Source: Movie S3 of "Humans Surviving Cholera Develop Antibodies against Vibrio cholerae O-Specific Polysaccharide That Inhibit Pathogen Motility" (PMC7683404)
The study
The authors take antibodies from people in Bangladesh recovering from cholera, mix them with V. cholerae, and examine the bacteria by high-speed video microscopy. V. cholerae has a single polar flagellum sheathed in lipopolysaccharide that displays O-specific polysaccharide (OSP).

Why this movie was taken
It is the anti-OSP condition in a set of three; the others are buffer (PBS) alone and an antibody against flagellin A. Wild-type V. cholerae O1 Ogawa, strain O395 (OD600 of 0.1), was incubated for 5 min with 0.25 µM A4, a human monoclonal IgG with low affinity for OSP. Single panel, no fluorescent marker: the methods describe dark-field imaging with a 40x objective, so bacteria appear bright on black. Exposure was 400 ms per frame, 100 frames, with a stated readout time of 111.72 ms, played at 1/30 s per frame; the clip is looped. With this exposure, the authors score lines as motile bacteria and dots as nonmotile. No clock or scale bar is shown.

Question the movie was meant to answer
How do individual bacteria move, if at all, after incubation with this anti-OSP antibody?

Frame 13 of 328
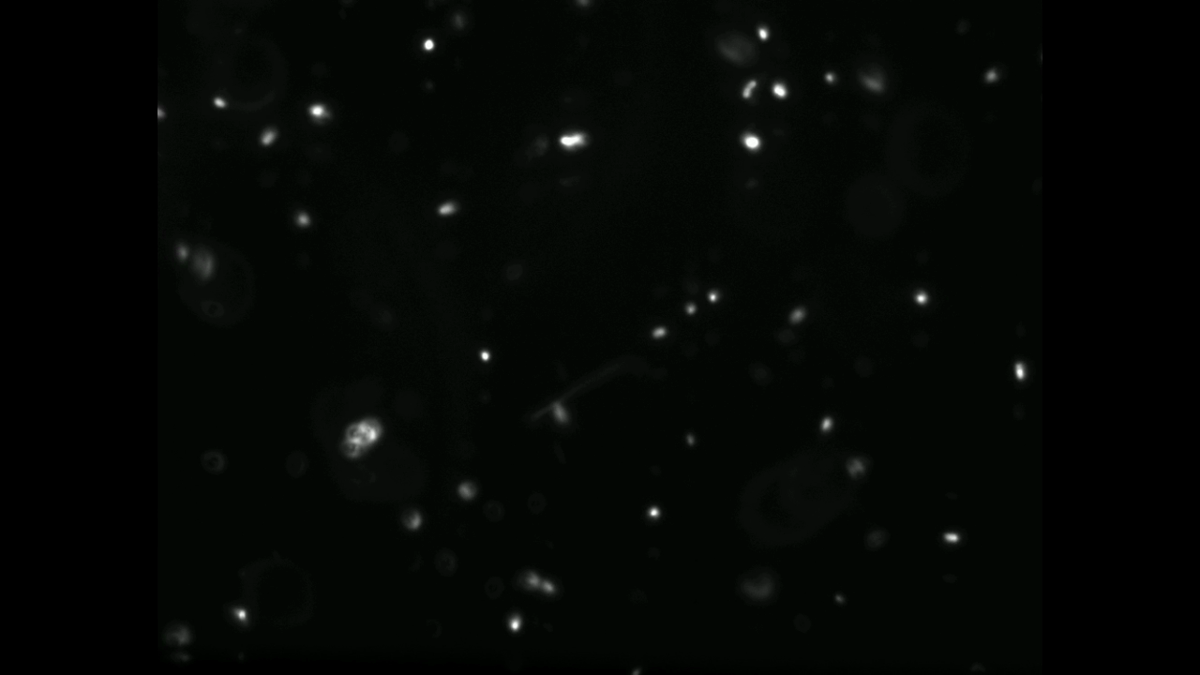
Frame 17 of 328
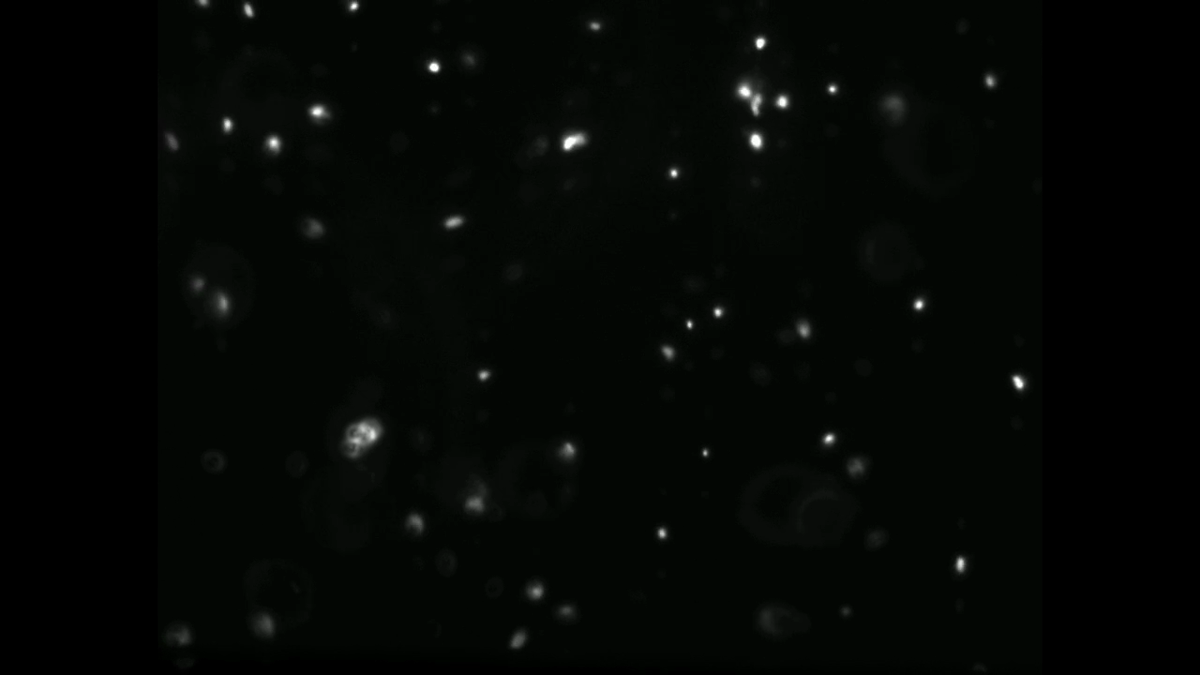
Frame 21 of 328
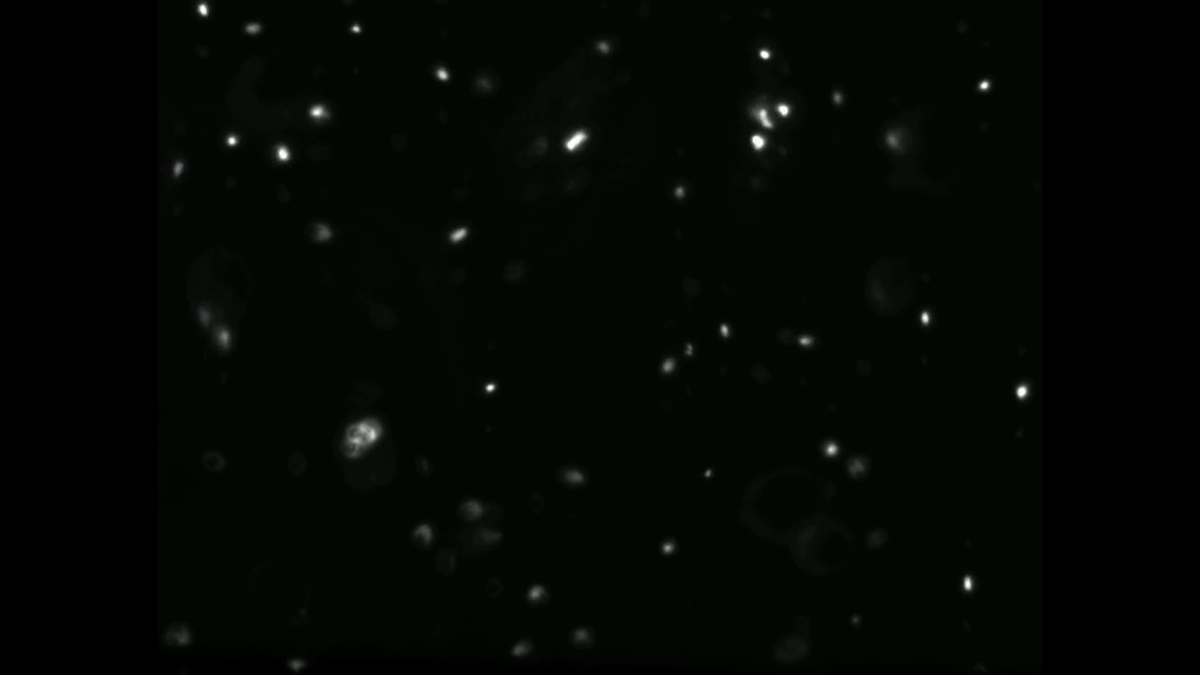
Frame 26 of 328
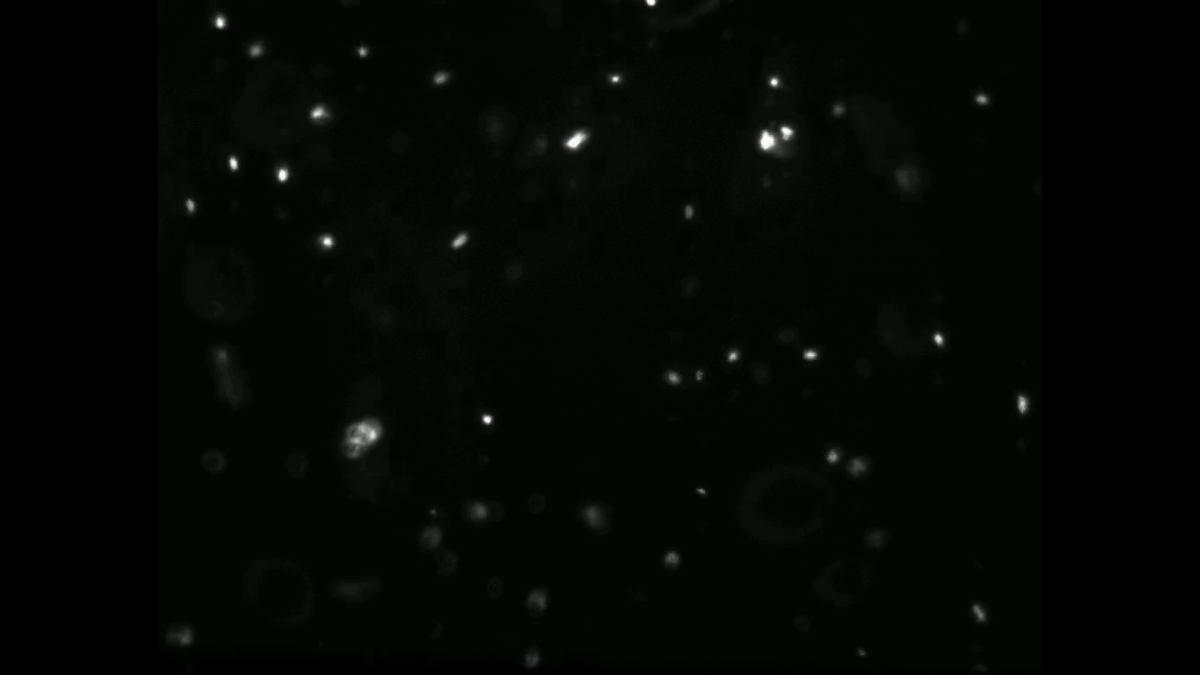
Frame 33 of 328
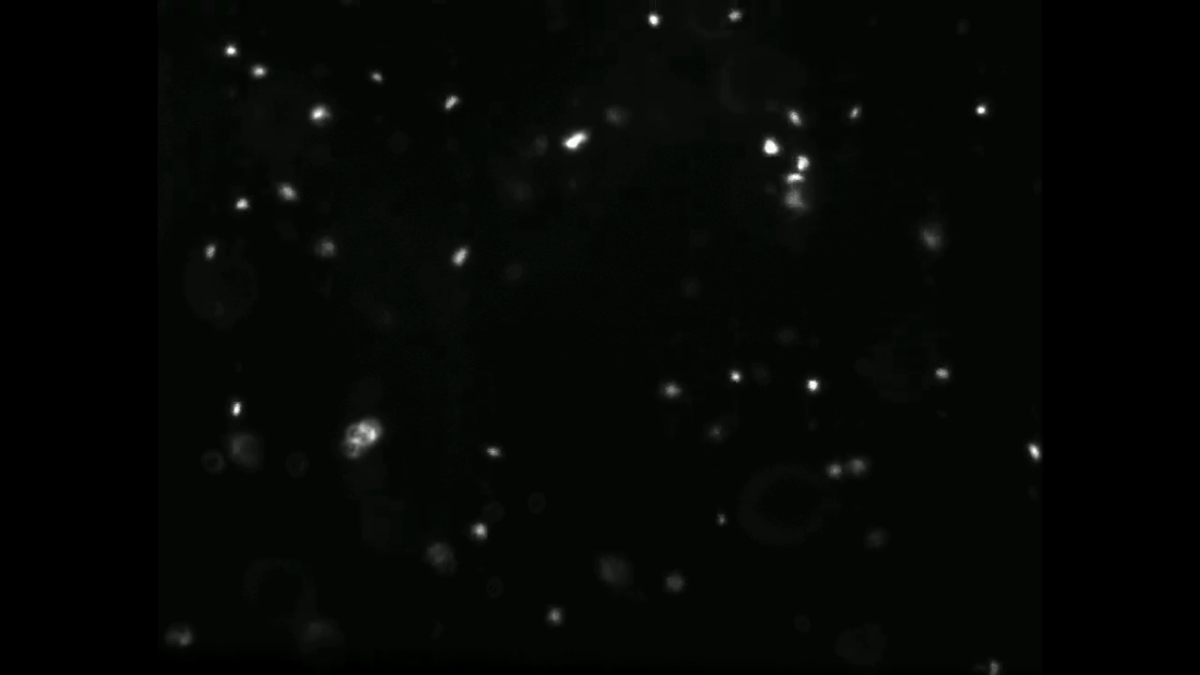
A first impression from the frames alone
A free-floating swimmer stops within one exposure and then only drifts. Seen: a comet-shaped mark (long tail, bright head) is followed by a compact dot. By the notes' tracking, that dot moves at its passive neighbours' pace for nearly 9 s and draws no further track. No cell touches it and it still moves with the fluid, so clumping or firm sticking does not explain the stop. Known, as cited in the notes: untreated cells slow but were not seen to stop (PMC8478464), and another anti-OSP antibody can arrest flagellar rotation without a visible tether (PMC12505965). Inference: this may be the moment A4 arrests a single cell, by sheath crosslinking or a stalled motor. It is one cell, and the link between the earlier blur and the comet crosses a missing exposure.

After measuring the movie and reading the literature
A swimming cholera cell pauses, drifts, then vanishes
In anti-OSP antibody one cholera bacterium stopped swimming and drifted with the fluid for about nine seconds, but its bright image then disappeared within about a second, so the film shows one pause of unknown cause and not a lasting arrest.

Three things the arrest claim needs cannot be tested in this file: that A4 caused the stop, what the flagellum did, and how the stop ended. What remains is one cell in one movie.

A stop is there, though not where the first reader put it. In the lower field the comets of frames 15-19 belong to a cell that keeps moving, and its neighbouring dot was present beforehand. The matching event is in the upper centre. Frame 15 shows a comet, frame 16 a compact dot ten pixels from the comet's head, and frame 14 nothing there. The dot then travels within the range of nearby passive drifters to frame 32, about 8.7 s. No neighbour touches it. So a free cell ceased to swim without clumping or firm sticking.

The crucial part was missed. The dot dims, and between frames 32 and 33 its bright image is lost: peak signal falls from 68 to 5 grey levels and flux by about four fifths. This is the sharpest of 54 track ends in A4; no genuine equal was found among 62 ends in PBS or 39 in anti-FlaA. I infer that the cell probably swam away. Against this, I found no departing streak, a faint object keeps drifting on the path in all three loop encodings, and another drifter changes focus within one gap. A cell still arrested but out of focus is therefore a serious rival.

Timing adds a warning. About a tenth of exposures is missing, as drift steps of 1.5 to 2 times normal show, and arrival and loss both fall on gaps. The blur in frame 14 cannot be linked to the comet.

Controls do not establish specificity. In PBS a blob becomes a compact drifter for about 16 s, though crowding leaves its identity uncertain. No clean case was found with anti-FlaA. Rates per swimmer could not be compared.

The source paper reports single-cell motility loss, proposes crosslinking or tethering, and counts still frames; no single-cell stop is described in the passages read. A later paper saw flagellar rotation intermittently or permanently arrested with another anti-OSP antibody, and not without it. Untreated O395-NT cells slow but were not seen to stop. An antibody-caused pause is plausible but unproven.

Verdict: one real pause of about nine seconds, ended by an unexplained disappearance. At most it is another instance of a published kind of arrest; a lasting stop is not shown.

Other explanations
(a) Lasting arrest, then the cell leaves focus during the gap: about 25%. For: under 5% motile with A4 at 0.25 uM (Fig. 3); a one-gap focus change in another drifter and the faint remnant. Against: the flux fell about 80%, more than at any other genuine track end.
(b) Temporary capture by a faint drifting particle, then escape leaving it: about 15%. For: the faint drifter after frame 32. Against: none seen on the back-projected path in frames 5-14, though it could be out of focus.
(c) Sudden loss of scattering while the cell stays (loss of contents, orientation, illumination): about 10%. For: prior dimming and a faint remnant. Against: no direct sign; plasma and polyclonal IgG did not lower viability (Fig S1), but A4 is not plotted there.
(d) A different drifter entered focus during frames 15-16: about 5%. Against: comet head and dot are about 10 px apart and no second object is seen.
(e) Codec artefact: excluded for the event by three agreeing loop encodings.

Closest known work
PMC12505965 (opened at passages), nearest: anti-OSP IgG G1, El Tor C6706, labelled flagella; flagellar rotation intermittently or permanently arrested, not seen without anti-OSP, no tethering. Same: anti-OSP IgG, single free cells, arrest. Different: antibody, strain, flagella seen. Left as new: only one pause of about 9 s in A4-treated O395, cause unknown.
PMC8478464 (opened at passages): O395-NT in 3D without antibody; speed drops are frequent but swimming never appears to stop.
PMC7683404 (source, opened at passages): population-level loss of motility.
PMC8092325 (opened at passages): anti-LPS isotype variants; crosslinking needed.
PMC8204294 (opened at passages): ZAC-3 IgA1 arrests motility in bulk assays.
PMC9198570 (search result only): natural flagellar stops in Rhodobacter.

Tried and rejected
Lower-field candidate: the dot predates the comet and the swimmer keeps moving. Automatic search for abrupt arrivals and losses in all three movies (tracks of 8 or more frames; it recovers this event first, a positive control): of the other three A4 arrivals, frame 25 is a broken link, frame 78 a drifter sharpening and frame 57 a drifter sharpening; a relaxed-search lead at frame 55 is also refocusing. The abrupt PBS loss at frame 50 is a broken link. Departing swimmer in frames 33-36: diffuse blobs near (655,110) already existed nearby in frames 31-32 and cannot be assigned. Codec artefact: tested with loops at offset 113.

